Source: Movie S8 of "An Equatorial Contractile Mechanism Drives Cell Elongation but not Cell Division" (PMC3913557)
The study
The authors examine how individual notochord cells of the sea squirt Ciona intestinalis change shape in the embryo, and the part played by actin, myosin and actin-binding proteins. These cells are arranged in single file along the tail.

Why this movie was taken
It tests α-actinin, which cross-links actin filaments and can bind membrane proteins. Embryos were electroporated with α-actininROD, a truncated form without the actin-binding head, driven by a notochord (brachyury) promoter. Expression is mosaic, so not every cell is labelled. Embryo age is 17 h after fertilization. Green is lifeact-mEGFP, which labels actin filaments; red is presumably the mCherry tag on α-actininROD (the caption does not give the colours). Single panel; each frame is a maximum projection of a confocal stack (25 sections, 1 µm apart), one about every 18.8 s for about 3.5 min. Clock printed at lower left; scale bar 25 µm. The last frame is much dimmer and lacks red, possibly an incomplete stack. Embryo orientation is not marked.

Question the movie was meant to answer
In cells expressing α-actininROD, what shape are the cells, where are the actin filaments, and how, if at all, do they move over time?

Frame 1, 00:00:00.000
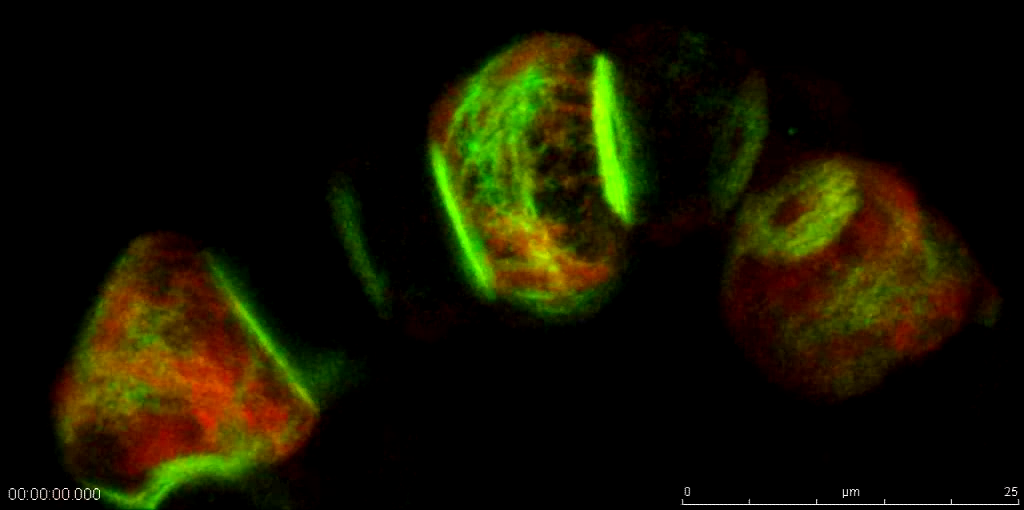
The Ciona notochord is a single file of cells joined end to end by flat faces, with the free lateral surface of each cell facing the surrounding tail tissue. In other work, these cells lengthen along the tail while a band of cortical actin and myosin tightens around the equator, much like a cytokinetic ring but without division; the band first forms beside the anterior end face and then moves to the equator (PMC4612727). α-Actinin probably helps bundle such filaments and tie them to the membrane. The ROD fragment can still dimerize but cannot grip actin, so it may poison endogenous α-actinin. The movie asks whether the actin still organizes and moves normally.

Expression is mosaic: three cells carry strong ROD signal, presumed from its mCherry tag, and fainter neighbours lie between them. Lifeact reports dense actin at the end faces, seen edge-on as bright plates beside the central cell and obliquely as a ring with a weaker centre on the rounded cell further along. The central cell is still much wider (about 21 µm) than long (about 13 µm between plates), and its sides bulge without an equatorial furrow. Its lateral cortex holds many curved, mostly circumferential filaments, spread in a broad, loose band that fills one half of the cell and leaves the other sparse, rather than a tight ring. One frame cannot show whether they flow, whether the band is simply young and still near the anterior face, or whether ROD caused this arrangement.

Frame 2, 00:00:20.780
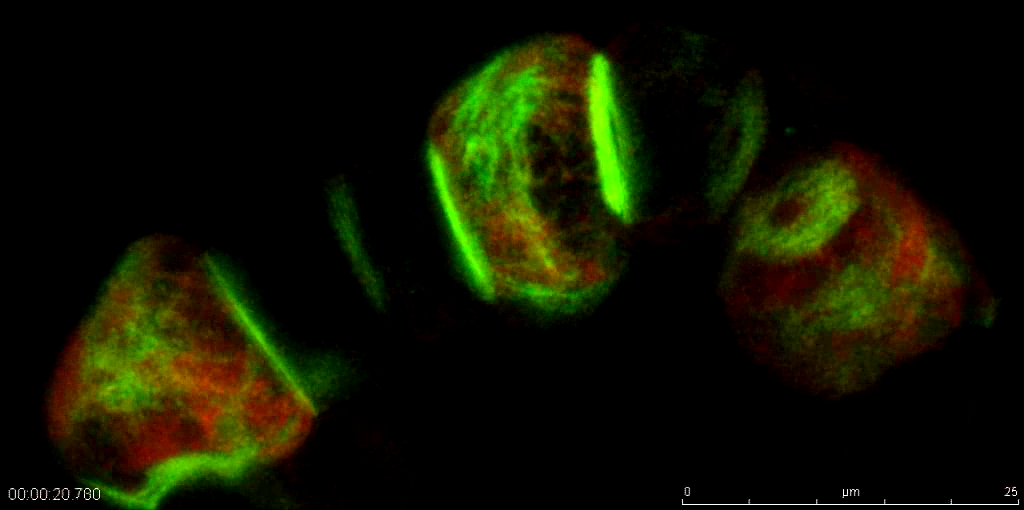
The cells keep their stiff end faces while the actin on their lateral cortex rearranges within about 20 s. In the wedge-shaped cell, lifeact signal gathers into brighter patches of meshwork where ROD signal dominated before, yet its flat end plate stays put. This suggests local filament assembly or clustering by myosin, not drift of the whole cell, though a small focal change could contribute to the brightness.

The free side of that cell has moved out by roughly half a micrometre, leaving a ROD-rich rim with little lifeact. The rounded cell's outer margin, beside its end-face ring, also pushes out. A cortex poorly held to the membrane could bulge this way under internal pressure, but one interval cannot separate that from a slight tilt.

In the central cell, the curved filaments are redistributed within the same broad band, still biased toward one end. No equatorial furrow has formed, and no consistent flow toward the equator is evident yet.

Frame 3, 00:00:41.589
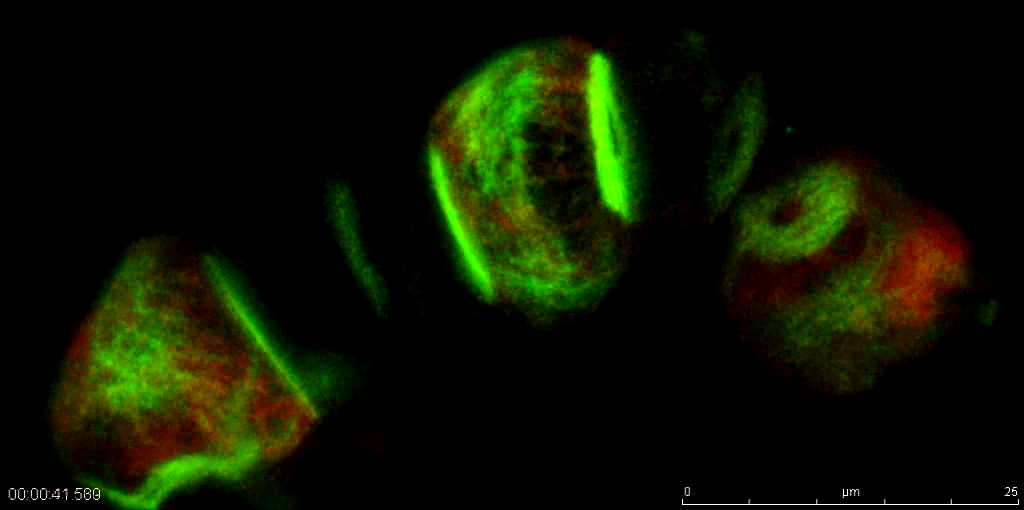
The rounded cell is now bulging locally, much as a blebbing cell does. The ROD signal concentrated on the shoulder beside the end-face ring has shifted into a broad lobe on the side away from the ring, its dense front advancing 1–2 µm while the cell edge itself moves out only about half a micrometre; the margin nearer the ring dims and draws in by up to 1 µm. The ring hardly moves, so tilt of the whole cell is now a weaker explanation. Lifeact is sparse in the lobe and concentrated beside it, which suggests that cytoplasm is being squeezed into a weak stretch of cortex by tension elsewhere. Poor actin–membrane linkage under ROD could encourage this, but blebbing alone does not show it: in a companion movie, cells of the same age carrying lifeact alone also bleb.

In the wedge-shaped cell, lifeact patches merge into a larger meshwork. Its ROD-rich, lifeact-poor rim is not simply retracting: it shifts 2–3 µm along the free margin, away from the bent end plate, and the edge sinks back where it has left. In the central cell, ROD loses ground on the flank where it dominated and gains on the opposite flank, while the curved lifeact band becomes more continuous, still without an equatorial furrow.

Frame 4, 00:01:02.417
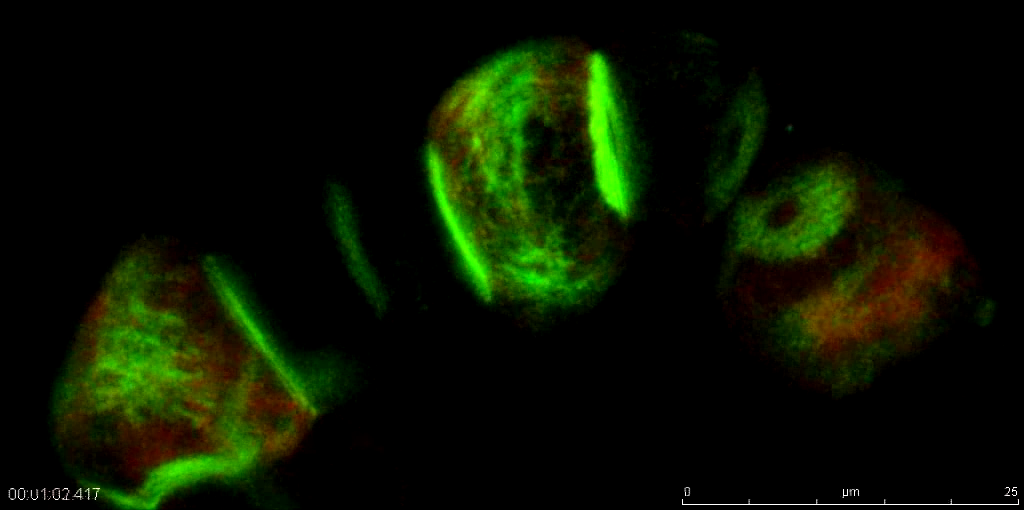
The bulge on the rounded cell is not staying put: ROD-rich material now spreads from the outer lobe across the cell's near face, in an oblique band alongside the end-face ring. The zone's centre lies about 4 µm from its previous position, while the lobe dims and its edge barely retreats. Because the ring stays in place, whole-cell rotation is unlikely. A travelling bulge would fit, with cytoplasm pushing around the circumference as new stretches of cortex detach and actin rebuilds behind it. ROD and lifeact now overlap in the band, though a maximum projection could stack separate layers. A single interval cannot establish sustained circling.

The wedge-shaped cell shows a smaller version of the same thing. Its ROD-rich patch moves a further 2 µm or so along the free margin in the same direction, and lifeact fills the rim it has left, as repair behind a moving weak spot would do; on its face the lifeact meshwork resolves into coarser strands.

In the central cell, lifeact gathers into more distinct circumferential strands, growing denser on the flank that ROD is leaving, while the remaining ROD concentrates on the opposite flank. ROD dims in every cell, mostly by bleaching, so only its distribution is informative. The central cell still has no furrow, and its end plates remain stable.

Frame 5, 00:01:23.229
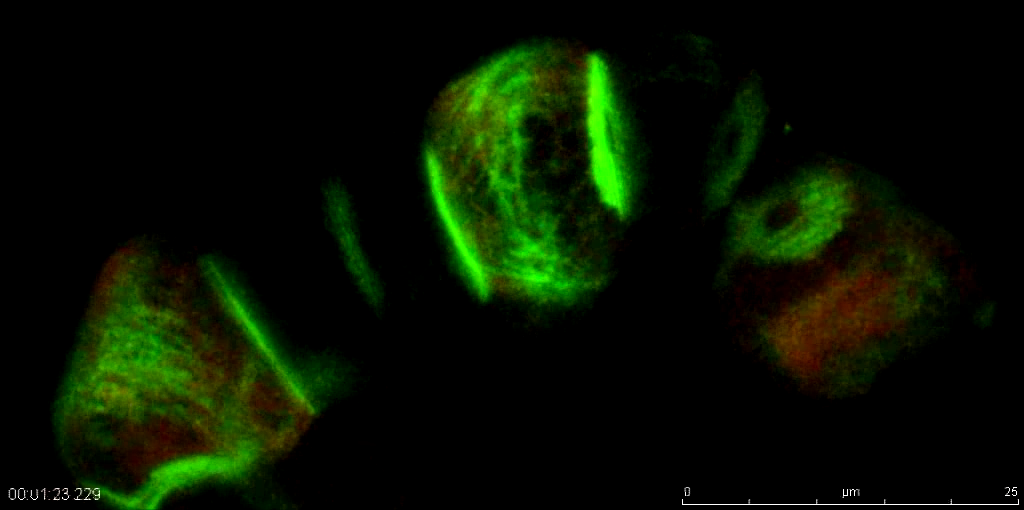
The rounded cell's ROD-rich zone has moved on in the same direction for a second interval, away from the former outer lobe and across the near face, its centre shifting about 4 µm in 20 s. The end-face ring stays put, so a disturbance travelling around the lateral cortex is now better supported. Lifeact-labelled patches and strands appear along the margin that ROD has vacated, while lifeact fades within the ROD zone, so actin probably rebuilds behind a moving stretch of weakened cortex.

The wedge-shaped cell's own ROD-rich patch has now reached the shoulder of its free margin, about 3–4 µm further along, and the shoulder swells outward by roughly 0.8 µm while lifeact lines the rim behind. This is a second, smaller travelling bulge, not a new weak site. On the face between, the coarse strands form near-parallel arcs between the two end plates, converging toward the narrow side, which suggests tension running around the circumference.

The central cell's strands join into a longer arc, densest nearer one end plate and without a furrow, so the filaments can align circumferentially without constricting the cell. Lifeact keeps gaining on the flank that began rich in ROD, while most of the remaining ROD lies on the opposite flank.

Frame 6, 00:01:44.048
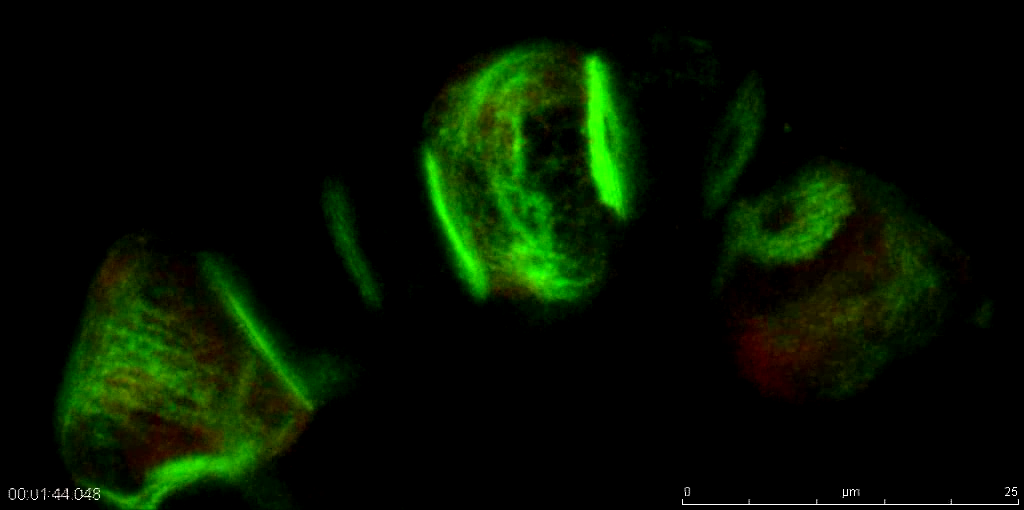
The rounded cell's weak zone has now crossed its whole visible face. For a third interval the ROD-rich zone has moved the same way, its centre shifting roughly 3–4 µm to the margin opposite the original lobe. There it forms a fresh lobe with almost no lifeact, which pushes out by more than a micrometre an edge that was only faintly labelled before. The end-face ring stays put, so a bleb-like bulge circling the lateral surface is now the best reading. Behind it, lifeact strands thicken along the far shoulder and a mixed ROD–lifeact haze fills the vacated face, as expected if actin rebuilds in the wake and tension there drives cytoplasm onward. A full circuit has not been seen.

In the wedge-shaped cell the parallel arcs sharpen. The travelling bulge now lingers at its shoulder: the edge stays pushed out, still ROD-rich, while lifeact begins to close in from the margin behind.

The central cell's filaments condense into tighter strands and loops. Its lifeact, which began mainly on one flank, is now slightly heavier on the other, and ROD is returning to that second flank as a small patch near one end plate. Actin has therefore been redistributed around the circumference, although its mass still lies in one half of the cell's length and no furrow forms.

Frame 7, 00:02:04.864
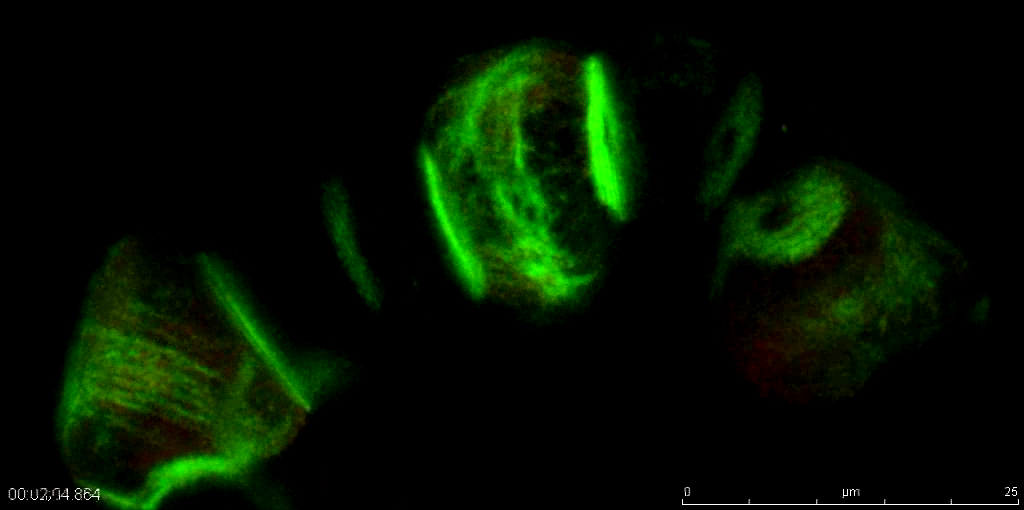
The rounded cell's weak zone has stopped advancing across the visible surface: the ROD-rich lobe stays at the margin it had just reached, with little outward movement, and fades. ROD also dims in the other two cells, so bleaching explains much of this, but the rounded cell loses it faster, as expected if the zone is also passing onto the hidden side. Lifeact meanwhile gathers into a brighter patch on the face just behind the lobe, which supports actin rebuilding in the wake. Continued circling remains unproven.

In the wedge-shaped cell, the arcs resolve into separate, nearly parallel bundles, so actin still bundles and aligns despite ROD, probably through myosin, other cross-linkers or remaining α-actinin. Its shoulder remains swollen, but a lifeact rim now forms there as ROD fades, as in a bleb whose cortex is being rebuilt.

The central cell's actin loop opens into elongated strands running along the circumferential arc, as tension along the band would produce. The densest strand on the near face now lies about midway between the plates, with looser mesh on one side only. Fine lifeact striations cover its small ROD-rich patch, so that site did not grow into a bulge, and no furrow forms.

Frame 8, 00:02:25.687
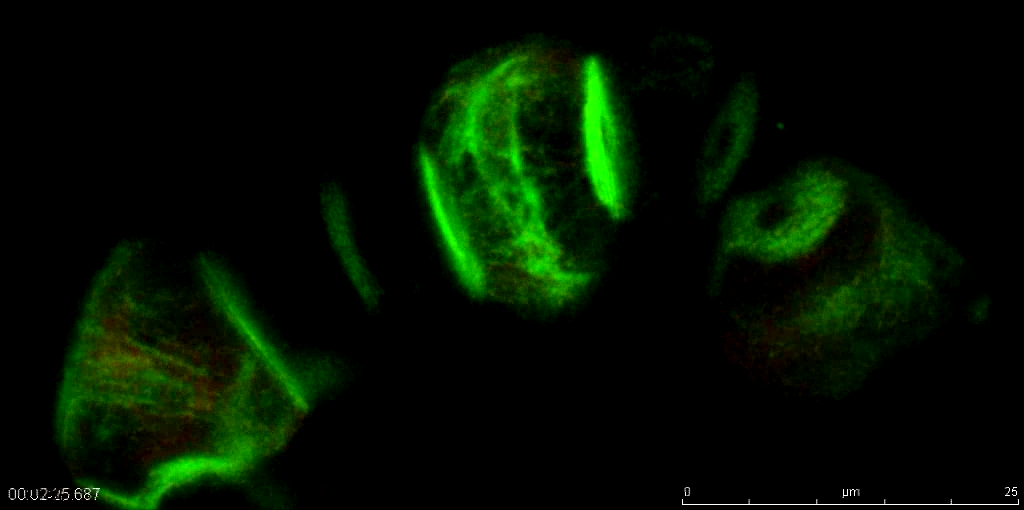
The wedge-shaped cell now thins the bundles it had just aligned. Lifeact drops by about a quarter across the parallel array, leaving a few long, thin strands that are still well aligned, while ROD rises locally on the face beside them although it falls in the cell as a whole. Filaments are probably disassembling or losing their bundling, and cytoplasm may be moving into the weakened patch. A bulge facing the viewer would not show in a projection, so detachment there cannot be excluded. At the shoulder, ROD has gone and a continuous lifeact rim lines the still-swollen edge, which fits cortical repair after the travelling bulge.

In the central cell, separate strands link into a longer circumferential arc, roughly midway between the plates, with a looser, meshed arc to one side. Sparse fine filaments cross the emptier cortex toward the other plate. Lifeact begins to drain from the flank where it had gathered, as ROD regains share there. The band is reconnecting, yet it forms no furrow.

The rounded cell's ROD-rich lobe fades further without advancing, partly through bleaching, and lifeact spreads behind it, consistent with cortical repair. No new lobe appears, so a full circuit remains unseen.

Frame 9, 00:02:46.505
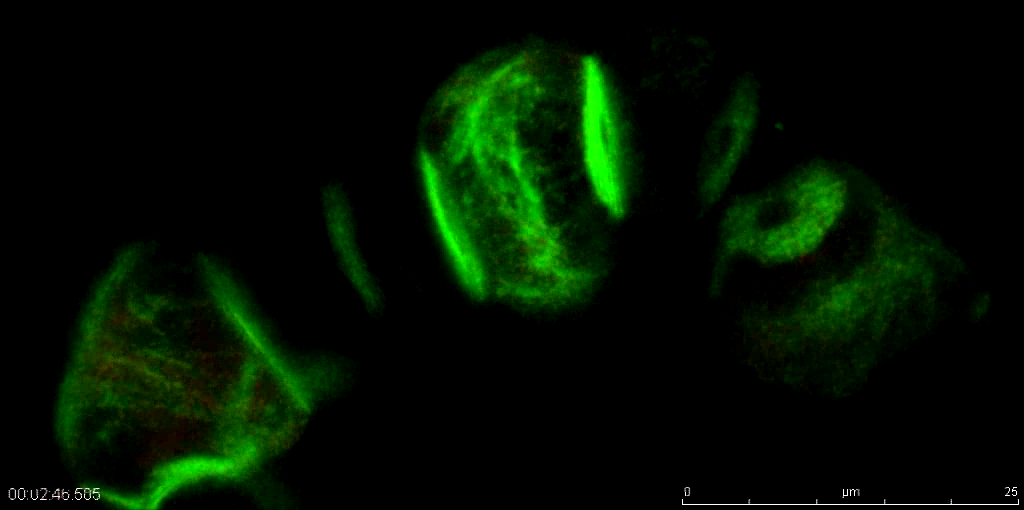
The rounded cell appears to be closing its weak zone: lifeact haze now reaches the margin where the ROD-rich lobe had settled, and only traces of ROD remain. Its edge neither advances nor clearly retracts, and no new lobe appears. Actin has probably rebuilt beneath the membrane and stalled the bulge there, although it could still have passed to the hidden side. ROD also falls in the other cells, so bleaching accounts for much of its loss.

The wedge-shaped cell pulls its swollen shoulder back in by about half a micrometre, now that lifeact lines that edge. This completes the order expected of a bleb: swelling with little actin, actin return, then slow retraction. On its face the bundles thin further and lose alignment, with no bulge at the visible margin, while the end plates hold firm.

The central cell keeps its long circumferential arc, about midway between the plates, but remodels its actin locally. The dense knot at one end of the arc loosens, with ROD showing within it, as lifeact continues to shift back toward the opposite flank, and a short lifeact strand forms along the nearby margin beside one end plate. Filaments are thus turning over within a persistent band, still without a furrow.

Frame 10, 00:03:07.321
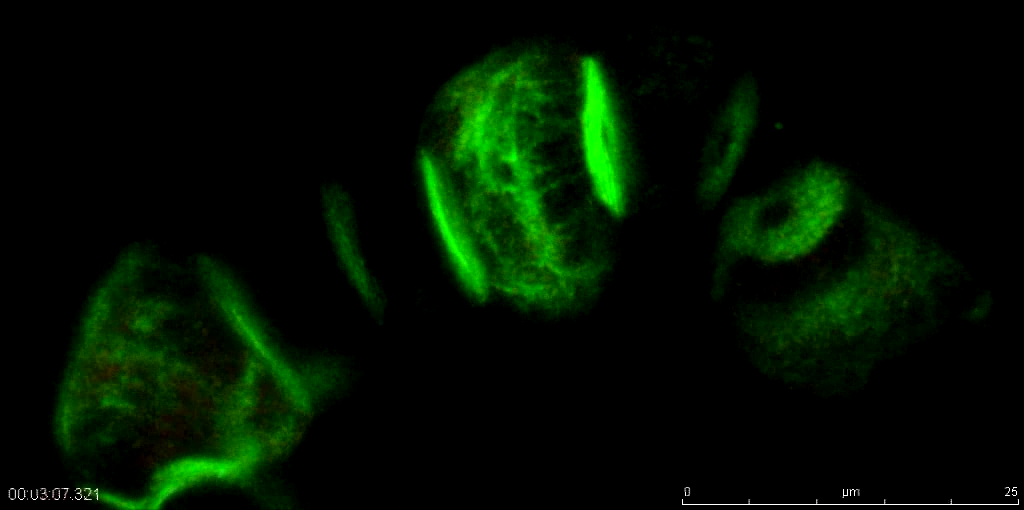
The central cell's actin band is becoming a branched network rather than tightening into a ring. Its long arc now joins the neighbouring arc through short cross-bridges that enclose small gaps, and fine lifeact strands run from the band across the sparse cortex toward the farther end plate, roughly along the tail axis. Such strands could be filaments being drawn into the band by myosin, or cortex stretched by its tension; similar strands flank the band in a companion movie of a cell carrying lifeact alone, so they need not be an effect of ROD. One interval shows no clear inward flow from the sparse side. The main arc stays near the middle with mesh on one side only, and no furrow forms.

In the wedge-shaped cell, the remaining parallel strands break into short patches with ROD between them, so the alignment has largely been lost. Its shoulder eases back a little more beneath a thick lifeact rim.

The rounded cell's ROD has gone from the margin where its lobe stalled, while a very faint ROD trace appears within the lifeact on the opposite shoulder, near the original lobe, without any outward movement of the edge. This could be the weak zone returning after passing underneath, or a new one, but so little ROD signal is left that it cannot be told from noise.

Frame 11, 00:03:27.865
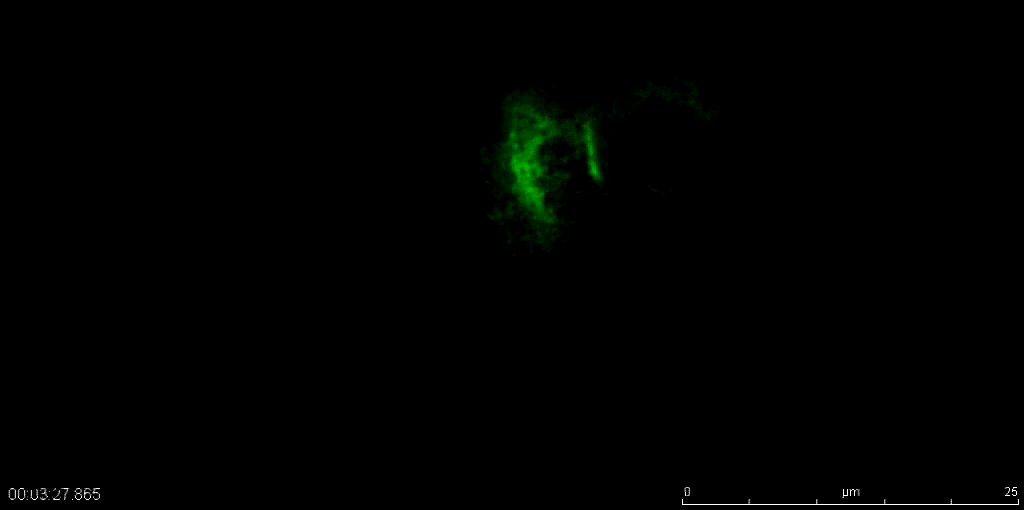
The cells have probably not dismantled their actin in 20 s. Lifeact and ROD vanish together from the outer cells and most end plates, which fits an incomplete stack, so this frame cannot show actin loss or flow.

What remains is probably a shallow layer of the central cell's lateral cortex. It still contains the meshed actin band, about 3 µm wide with small gaps, separated from a short piece of the farther end plate by sparse cortex. The arc therefore belongs to the cell's surface and is not created by stacking deeper layers. Its place matches the last full frame, where the main arc runs roughly midway between the plates with looser mesh to one side.

Over the movie, ROD-expressing cells bundled and remodelled actin, but the central cell formed no furrow. Weak, ROD-rich zones travelled over the rounded cell's face and along the wedge-shaped cell's margin, and in the central cell lifeact swung from one flank to the other and partly back. Cells without ROD also bleb, so what stands out here is that the bulges move; a full circuit, and ROD as the cause of the movement, remain unproven.

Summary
Ciona notochord cells hold each other at stiff, actin-rich end faces while their free lateral cortex remodels. Other work links elongation to an equatorial actin–myosin band. Here, cells with the presumed ROD signal kept their end plates almost fixed, but their lateral actin rearranged within each 20 s interval, and weak, ROD-rich zones travelled. In the rounded cell, a ROD-rich, lifeact-poor zone left one shoulder (0:20), formed a lobe (0:41), crossed the visible face by 1:44 at about 0.2 µm/s, then faded as lifeact filled in behind. In the wedge-shaped cell, a smaller zone ran along the free margin (0:20–1:23), swelled the shoulder by about 0.8 µm and retracted from 2:46, after lifeact lined it; face bundles aligned by 2:04 and were lost by 3:07. The central cell's lifeact swung from one flank to the other (0:20–2:04) and partly back, with ROD's share shifting the opposite way at first, while its strands joined into a branched arc roughly midway between its plates. ROD bleached steadily by about a quarter or more per interval, so only its distribution is informative. The final, apparently incomplete stack cannot show actin loss.

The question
The movie answers partly. Shapes differ: the central cell is broad and bulging, wider than long, without a furrow; one cell is wedge-shaped with a transient shoulder bulge; one is rounded with a transient lobe. Actin is dense at end faces and forms lateral meshes, strands or arcs, best seen at 0:00, 1:44 and 2:46. The clearest movements are the travelling zones and the exchange between flanks. Toward the equator, strands in the central cell's dense half drift only slowly, about 0.2 µm per interval (roughly 10 nm/s, against about 30 nm/s in control cells of other work, PMC4612727), and no matching flow comes from the sparse half. In companion movies, same-age cells with lifeact alone carry a central band, often with an indented side, and also bleb, one bleb reaching about 2 µm within 20 s, gaining lifeact and retracting in place; in younger ROD cells, ROD-rich patches reappear about every minute. Blebbing itself is therefore not a ROD effect; moving bulges and the missing furrow may be, but few cells are followed for about 3.5 min.

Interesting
1. The rounded cell's end face is an actin ring with a persistent weak centre (0:00–3:07), and the adjacent oblique end face looks similar. The centre is probably the apical domain or a small lumen: polarity protein gathers at the centre of these contacts by 15 h and lumens grow at 15–18 h (preprint, PMC13042197), though timing varies with temperature. I am sure of the pattern but not its identity; imaging apical polarity markers through lumen opening would test it.

2. The wedge-shaped cell's two plates differ: one stays straight, the other sharply bent. Unequal pressure, tension or packing could cause this. The shape is clear, the cause a guess; laser cuts in each plate, compared with unlabelled cells, would test it.

3. In the central cell, lifeact and ROD change flanks in opposite senses for the first 1:23, as if contraction on one side pushed cytoplasm to the other. I am fairly sure of the exchange but unsure that it repeats, since about one cycle was seen. Longer imaging with a myosin reporter and acute myosin inhibition would test it.

